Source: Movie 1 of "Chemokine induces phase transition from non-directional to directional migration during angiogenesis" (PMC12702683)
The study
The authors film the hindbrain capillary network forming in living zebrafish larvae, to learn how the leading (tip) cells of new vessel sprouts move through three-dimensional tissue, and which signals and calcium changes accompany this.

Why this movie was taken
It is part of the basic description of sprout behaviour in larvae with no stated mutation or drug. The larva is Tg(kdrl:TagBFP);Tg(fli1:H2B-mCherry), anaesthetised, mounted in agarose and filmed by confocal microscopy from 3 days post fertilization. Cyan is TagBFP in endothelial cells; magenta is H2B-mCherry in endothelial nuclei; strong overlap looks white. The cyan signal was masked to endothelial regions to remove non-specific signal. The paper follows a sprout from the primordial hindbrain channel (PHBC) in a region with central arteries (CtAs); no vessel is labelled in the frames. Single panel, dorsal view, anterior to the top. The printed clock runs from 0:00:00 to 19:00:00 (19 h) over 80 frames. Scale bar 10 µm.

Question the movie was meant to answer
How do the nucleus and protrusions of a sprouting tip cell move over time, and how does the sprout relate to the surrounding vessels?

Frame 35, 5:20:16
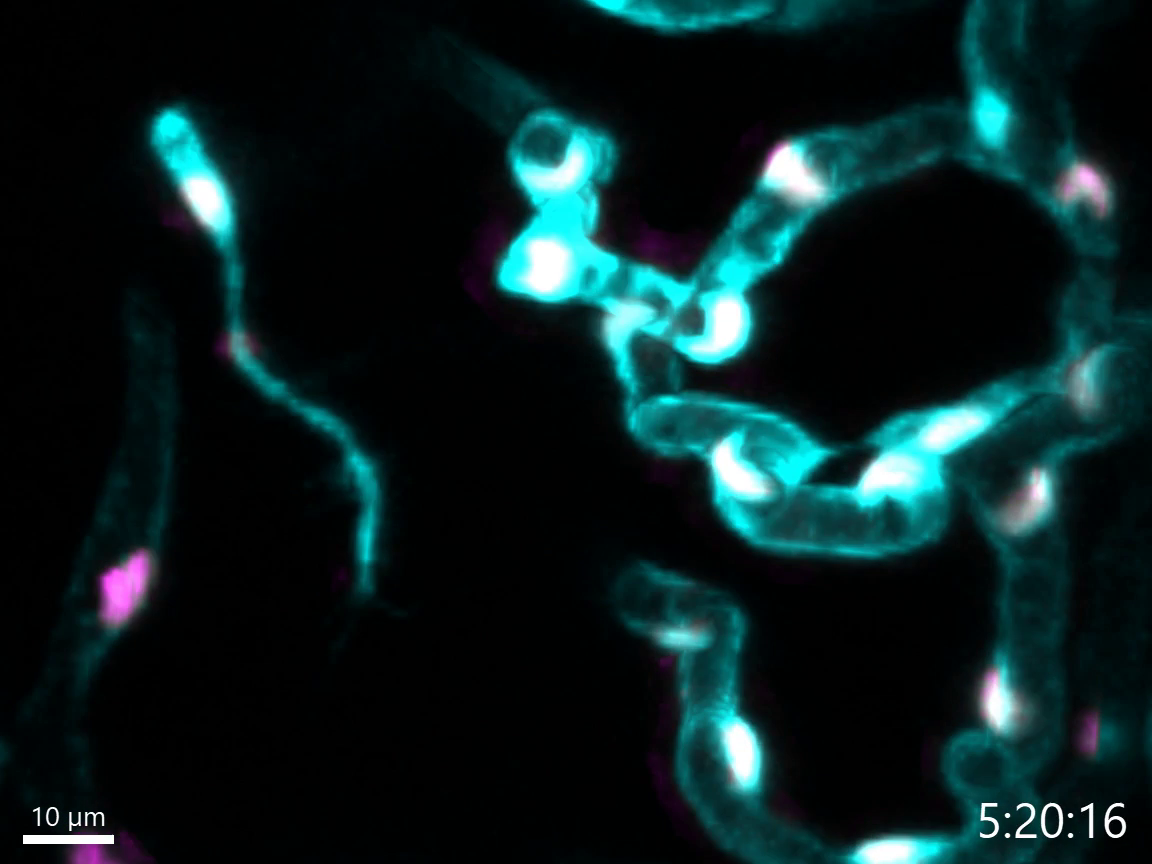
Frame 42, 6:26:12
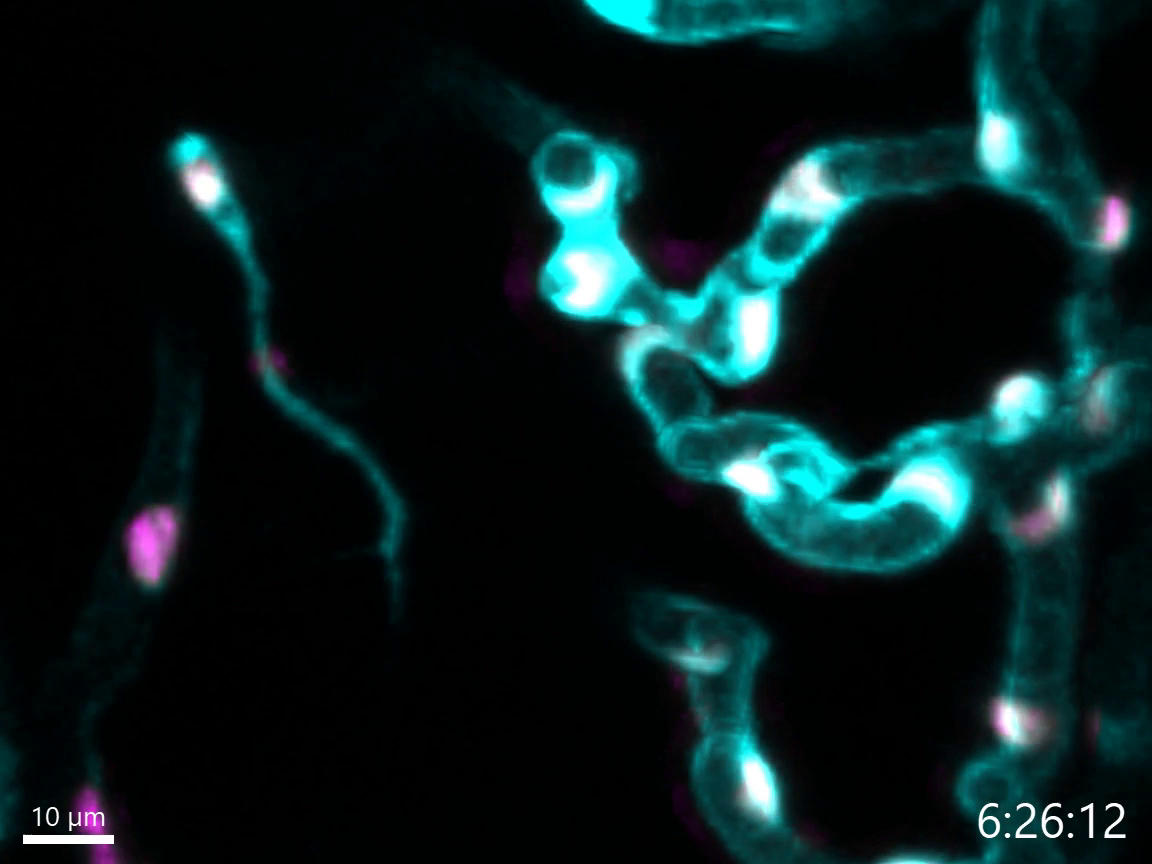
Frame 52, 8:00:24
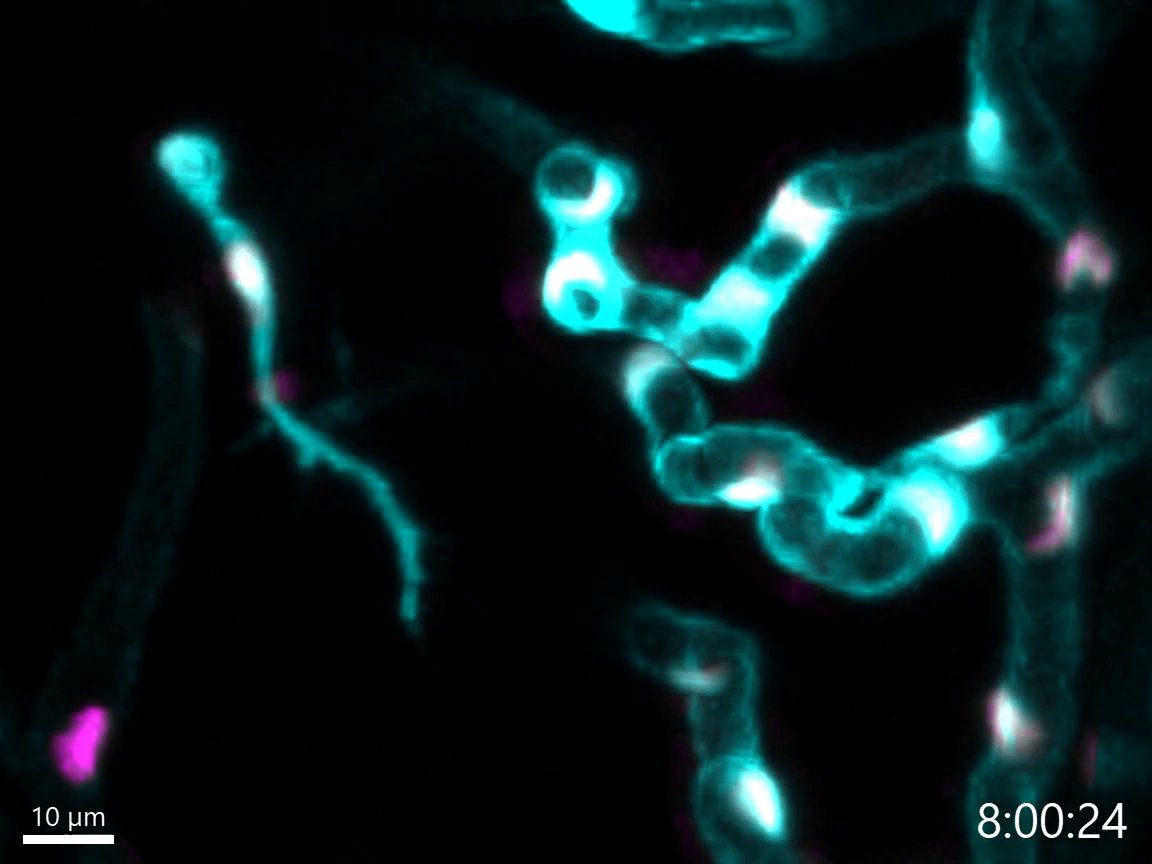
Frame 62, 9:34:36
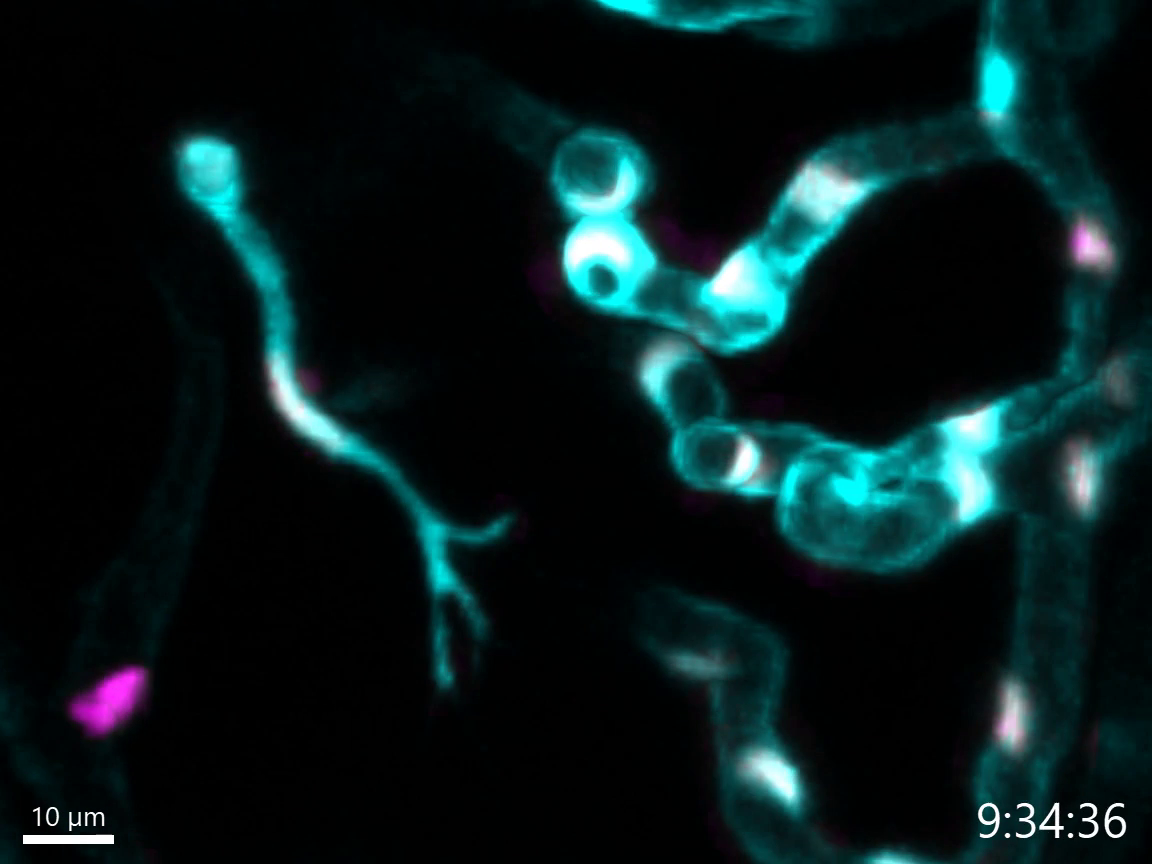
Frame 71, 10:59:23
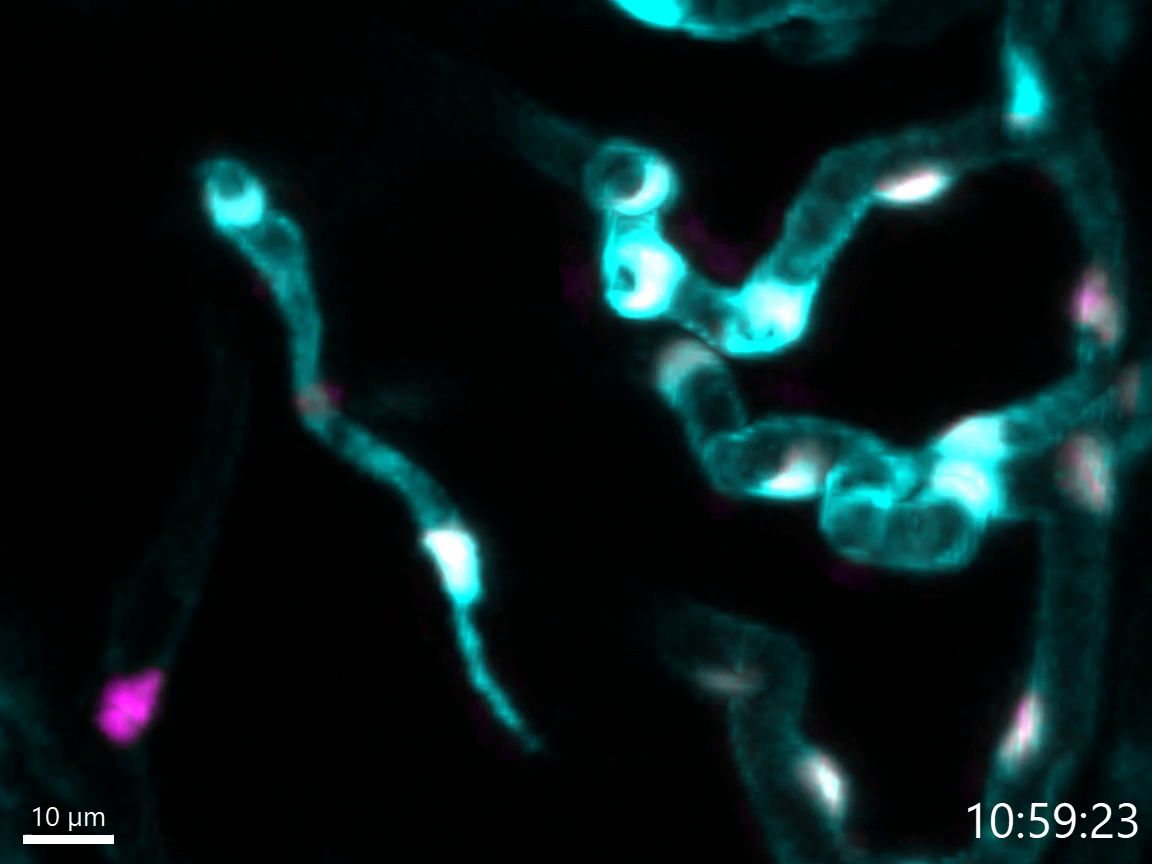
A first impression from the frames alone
A hollow-looking rear swelling appears before the tip nucleus begins its sustained advance. Frames: the tip nucleus lies back near the sprout's rear at 6:16-6:26. A ring-like TagBFP swelling forms behind it from about 7:04, and a dimmer second nucleus enters it by 8:00. Only then, mostly after 7:41, does the tip nucleus start its long run, while the cord behind it thickens and looks partly hollow. Known: lumen pressure and water inflow can help endothelial sprouts expand. Inference: the nucleus may be pushed by a follower cell or pressurised lumen from behind, as well as pulled from the front. The notes explain the run mainly by front anchoring and motors. One sprout gives only an order of events, and the ring could be a vertical tube seen end-on.

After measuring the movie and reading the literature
Rear swelling and nuclear run begin nearly together
In one growing brain vessel of a young zebrafish, the rear of the sprout widens into a ring, a second cell arrives and the leading cell's nucleus sets off within about an hour of each other; which comes first cannot be settled, nothing tests whether one drives another, and the ring is probably a vertical tube seen end-on.

The claim is that a hollow swelling forms behind the tip nucleus before its long run, so that pressure or a follower cell might push it. This is one run in one sprout. The decisive tests (z-stack, lumen dye, junction marker, pressure change, follower ablation) cannot be run here.

The structures are seen. A rounded TagBFP cap with a faint centre lies behind the nucleus at frames 46-50. Its hole is shallow (0.03-0.13) beside the CtA control (0.23-0.68). A dim second nucleus enters it at frames 51-52 in the red channel.

The order is unresolved. The nucleus slid back about 5 µm over frames 37-43 and turned forward at 44, a retreat the first reader did not describe. By frame 47 it had regained 2.1-3.6 µm, depending on reference, while the cap was still 5.2-5.5 µm wide; the main widening, to 7.1 µm, came at frames 48-50. That argues against 'swelling first'. But a smaller widening at frames 41-44 came before or with the turn, although the nucleus may contaminate it, and the main widening did come just before the fastest phase. A lead of 1-2 frames was significant in one of four tests, the most confounded. Of two large widenings, one was followed by retreat. A clearly hollow cord appears mostly after frame 62. So pressure as trigger is not supported, nor excluded.

The ring has a plain reading: with the follower's crescent nucleus beside it at frames 68-80 it resembles vertical-looking CtA tubes in the same field. I infer that the base dips toward the PHBC and is seen end-on.

Follower entry lies close to the faster advance. The nucleus passed its old position at frame 49, 50-51 or 52 by different references, and forward motion began over an hour before the follower was seen, so gating by the follower is only a possibility. The source paper already argues for tip/stalk coordination: 13.3% of runs stall and restart when stalk cells leave the parent vessel. Fig 1C-E shows this recording, small retreat included, without remarking on the rear body.

Order is testable in none of the three other movies; Movie 4 alone shows a similar rear body. 

Published work reads against pushing: lumen expansion precedes tip-cell slowing on chip, and pressure inhibits injured vessels, though its authors doubt this holds in development. Aquaporin work concerns the tip cell itself.

Verdict: real structures, probably ordinary follower entry and lumen extension; cause untested.

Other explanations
1. Pressurised rear lumen pushes the nucleus: about 10%. Required tests (lumen dye, pressure or aquaporin block, collapse of the swelling) not available. For: a cap-diameter measure leads nuclear movement by 1-2 frames (r=0.53; circular-shift p=0.016 against rear reference); main widening just before the fastest phase. Against: p=0.22 against the landmark; that measure excludes the nucleus and is geometrically confounded; fixed-position width gives r=0.36, p=0.46 (rear) and r=0.35, p=0.44 (landmark), though still peaking at lag +2 to +3 frames. 1 of 2 widenings gave no run. No clearly hollow cord at run onset. Lumen expansion slows tip cells in other systems.
2. Follower cell pushes or releases the tip cell: about 15%. Required tests (junction marker, follower ablation) not available. For: follower entry at 51-52 lies close to the faster phase; the paper's stalled cases. Against: forward motion began 7-8 frames (65-75 min) before the follower nucleus is seen, and by the rear reference the old position was passed 2 frames before it. A follower drawn along fits equally.
3. Display effect (mask edge, desaturation, base tilting in z) as the whole explanation: about 5%; probably contributes to the ring's sharpness. Against: follower nucleus in the independent red channel; later lumen clear.

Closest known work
Nearest, opened: PMC12702683 (source): same recording; stalled runs restart with stalk-cell exit. Left as new: only the timing of the rear ring and retreat in 1 sprout.
PMC12304211 (opened, passages): tip-cell movement against lumen area proximal and distal to the nucleus in on-chip sprouts; in most cases lumens emerge or expand about 30 min before DEceleration. Same measurement idea, opposite sign to the push reading, different system.
PMC9098626 (opened, passages): intraluminal pressure inhibits elongation of injured zebrafish vessels and on-chip sprouts; authors think developmental sprouts are not inhibited. 
PMC11841990 (opened, passages): aquaporin water inflow raises tip-cell volume and aids migration of zebrafish ISV sprouts: pressure inside the tip cell, aquaporin enriched at its leading edge, not a lumen behind the nucleus. It cites Gebala 2016 for pressure-driven lumen expansion (that paper not opened).
PMC4610218 (abstract only): lumens in zebrafish sprouts form by membrane invagination/cell hollowing or cord hollowing.

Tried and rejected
Lag analysis of rear size against nuclear movement: suggestive (p=0.016) with a diameter measure that excludes the nucleus and uses the rear reference; not significant with the landmark (p=0.22) or with fixed-position width (p=0.46, 0.44). First ring metrics (centre/rim, min/max) did not separate ring from cord; replaced by hole depth with a CtA control box, whose maximum may come from any hole in that box. Cap widths after about frame 70 (mask breaks up) and in early frames or 40-44 (nucleus in or near the band) are unreliable. The dim magenta spot was used as a landmark, not a sprout nucleus. Withdrawn from my first version: that the widening does not precede the run at all, and that net progress and follower entry coincide within one frame. Both were too firm.

